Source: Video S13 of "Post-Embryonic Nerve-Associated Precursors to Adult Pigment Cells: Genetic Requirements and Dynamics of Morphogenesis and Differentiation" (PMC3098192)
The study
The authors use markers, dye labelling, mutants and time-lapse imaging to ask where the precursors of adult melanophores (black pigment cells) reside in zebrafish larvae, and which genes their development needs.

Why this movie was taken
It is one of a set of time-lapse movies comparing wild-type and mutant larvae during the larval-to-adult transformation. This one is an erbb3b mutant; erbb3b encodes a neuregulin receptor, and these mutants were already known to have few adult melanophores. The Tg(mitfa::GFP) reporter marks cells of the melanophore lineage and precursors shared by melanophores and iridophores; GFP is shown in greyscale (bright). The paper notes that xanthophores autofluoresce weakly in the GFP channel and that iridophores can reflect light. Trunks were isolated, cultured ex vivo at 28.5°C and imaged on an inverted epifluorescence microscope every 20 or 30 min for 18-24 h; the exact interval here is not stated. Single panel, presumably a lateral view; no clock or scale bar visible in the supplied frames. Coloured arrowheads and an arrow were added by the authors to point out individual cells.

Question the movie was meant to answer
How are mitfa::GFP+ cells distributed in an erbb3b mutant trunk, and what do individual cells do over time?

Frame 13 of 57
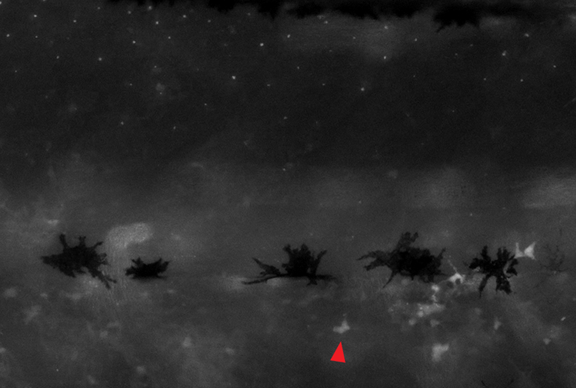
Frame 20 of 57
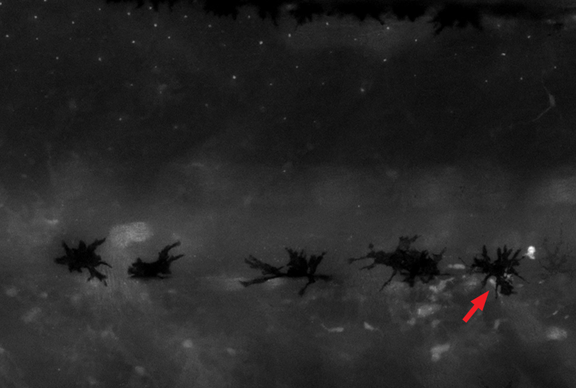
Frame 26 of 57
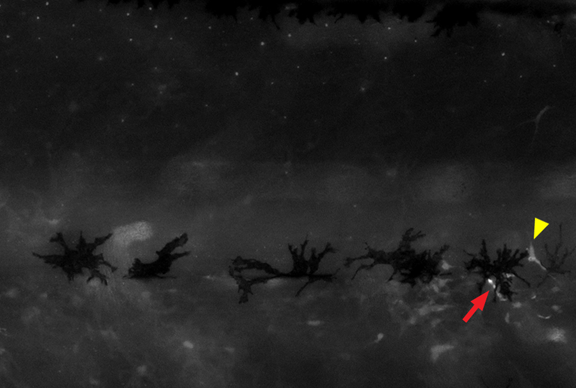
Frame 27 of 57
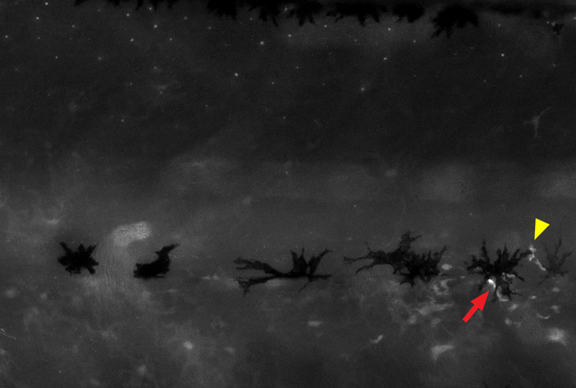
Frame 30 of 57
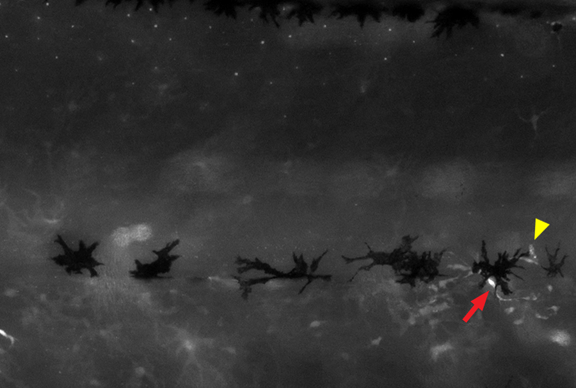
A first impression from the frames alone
The emerging GFP+ cell may be a lateral neighbour, or its daughter, that passed under the melanophore. Frames show a very bright GFP+ cell on the melanophore's outer flank from frame 1. It bends along that edge at frame 10 and becomes fainter and broken by about frames 15-20. A signal on the ventral side then brightens in place and leaves at frames 30-34. The loss on one side overlaps in time with the gain on the other, and melanin hides the space between. Inference: the emerging cell could be the first cell crossing beneath the melanophore, or a daughter from a hidden division, rather than an arrival from a deep precursor site. This matters because the second reading implies a surviving deep source without Erbb3b, while the first implies only local reshuffling.

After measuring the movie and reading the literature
Origin of one emerging pigment precursor stays ambiguous
In one mutant fish movie, a glowing pigment-cell precursor that seems to come out from under a black pigment cell may be the hidden daughter of a bright neighbour that had just moved the other way and rounded up, but the movie cannot tell this from a new arrival.

The tests that would settle this, depth and cell identity, cannot be run on a single-plane movie in which melanin hides the critical spot. What follows is one event in one movie.

Adult melanophore precursors are scarce without Erbb3b, and the source paper says the few new ones come from near the horizontal myoseptum. The first reader asked whether the arrowed arrival could be the bright flank cell, or its daughter.

The sightings are real, but their order differs. As the flank empties (normalised excess 111 to 3, frames 9-13), the dorsal zone doubles (91 to 184) and the ventral notch stays at its minimum, at every threshold tried. The first disappearance is therefore mainly dorsal movement; about two thirds of the lost raw signal is recovered there. At frame 15 a second flank patch and the notch signal appear together, separated by a dark lobe, and coexist until 27. The notch then grows and its cell leaves at 30-33. They may be two ends of one cell or two cells.

A hidden division is my narrow favourite (about 40%). The flank cell is a compact ball at frame 11. Three of three other balls noticed in this movie were followed by two bodies, including the authors' own dividing cell, though only that one is annotated and I did not search systematically. Against this, the annotated cell needed 8-9 frames to separate, the new patches come after 4, and daughters are never resolved. A separate cell emerging as the authors state is almost as likely (about 35%); the intact cell returning is less so (about 20%) because extra dorsal signal persists.

Several checks went against my earlier argument. The frame-to-frame exchange test failed on a movement that is plainly visible, so its null result is dropped. Wild-type S9, which shows an emergence at the myoseptum, holds one image for frames 1-7, so its quiet baseline is about one time point. S7 shows myotome cells and is not a repeat. The myoseptum nerve cell in Fig S3 is in the control larva. Deep mitfa+ cells are rare in erbb3b sections (Fig 4A), which makes a hidden deep cell less expected but does not exclude one.

The paper marks this cell as emerging from the myoseptum's "vicinity", and reports raised erbb3b division. What remains is a caution about one example. It shows neither a misassigned class nor a deep source.

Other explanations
1. Separate GFP+ cell hidden under or medial to the melanophore that came out near the myoseptum, as the authors label it (about 35%). For: the flank signal moved dorsally before the notch rose; the notch profile narrows as it brightens (half-decay 8 px at frame 15, about 3 px from 19), weak because early amplitude is low; S9 shows a cell appearing between myoseptum melanophores. Against: flank patch and notch appear together just where a GFP+ cell had been, with a thin crescent linking flank to dorsal lobe at 13-15; deep mitfa+ cells are rare in erbb3b (Fig 4A, roughly 1 v. 10 per section). S9 is weaker than it looks: frames 1-7 are one held image, so 'no earlier bright neighbour' rests on about one time point. Depth is not shown.
2. The intact flank cell goes up, returns at 15, then passes under the lobe (about 20%). For: the crescent, the flank patch, the opposite drift of levels, similar brightness of early flank cell (mean 122) and exit cell (132). Against: dorsal gain persists (78 at 5-9; 157 at 15-19; 177 at 20-26). A direct ventral crossing at 9-14 is disfavoured.
3. Melanin movement or focus alone (about 5%): may add to brightening, but the body translates at 30-34.

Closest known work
Nearest: PMC3098192 (source, opened): the same cell, named as emerging, and raised division in erbb3b. Left as new: only the caution that, in this one example, a rounded neighbour had just left the site and a hidden daughter or return is not excluded. PMC3098193 (commentary, passages opened): repeats few precursors with more proliferation; no origin test in the passages returned. PMC6392274 (passages opened): ErbB-dependent adult pigment stem cells; no such time-lapse in the passages returned. PMC4853480 (abstract only, not opened): pigment-cell competition; different question. Five searches found nothing re-tracing this movie.

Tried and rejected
Direct flank-to-ventral transfer at 9-14: disfavoured; the dorsal zone rose instead. Frame-to-frame exchange at 15-30: withdrawn, because it failed its positive control. Conserved brightness as proof: rejected; melanin hides signal, another cell is in the dorsal zone, exposure changes. S9 as a strong negative control: weakened, since frames 1-7 are a held image. S7 as myoseptum emergence: withdrawn; its legend and arrows describe cells from within the myotome, and the bright cell near the melanophore has a faint patch before it. Diffuse glow at frames 1-3 as a deep cell: rejected; similar glow lies elsewhere. Fig S3 as support for an ErbB-independent source: withdrawn. Whether the original cell is the later dying one: could not be assigned.

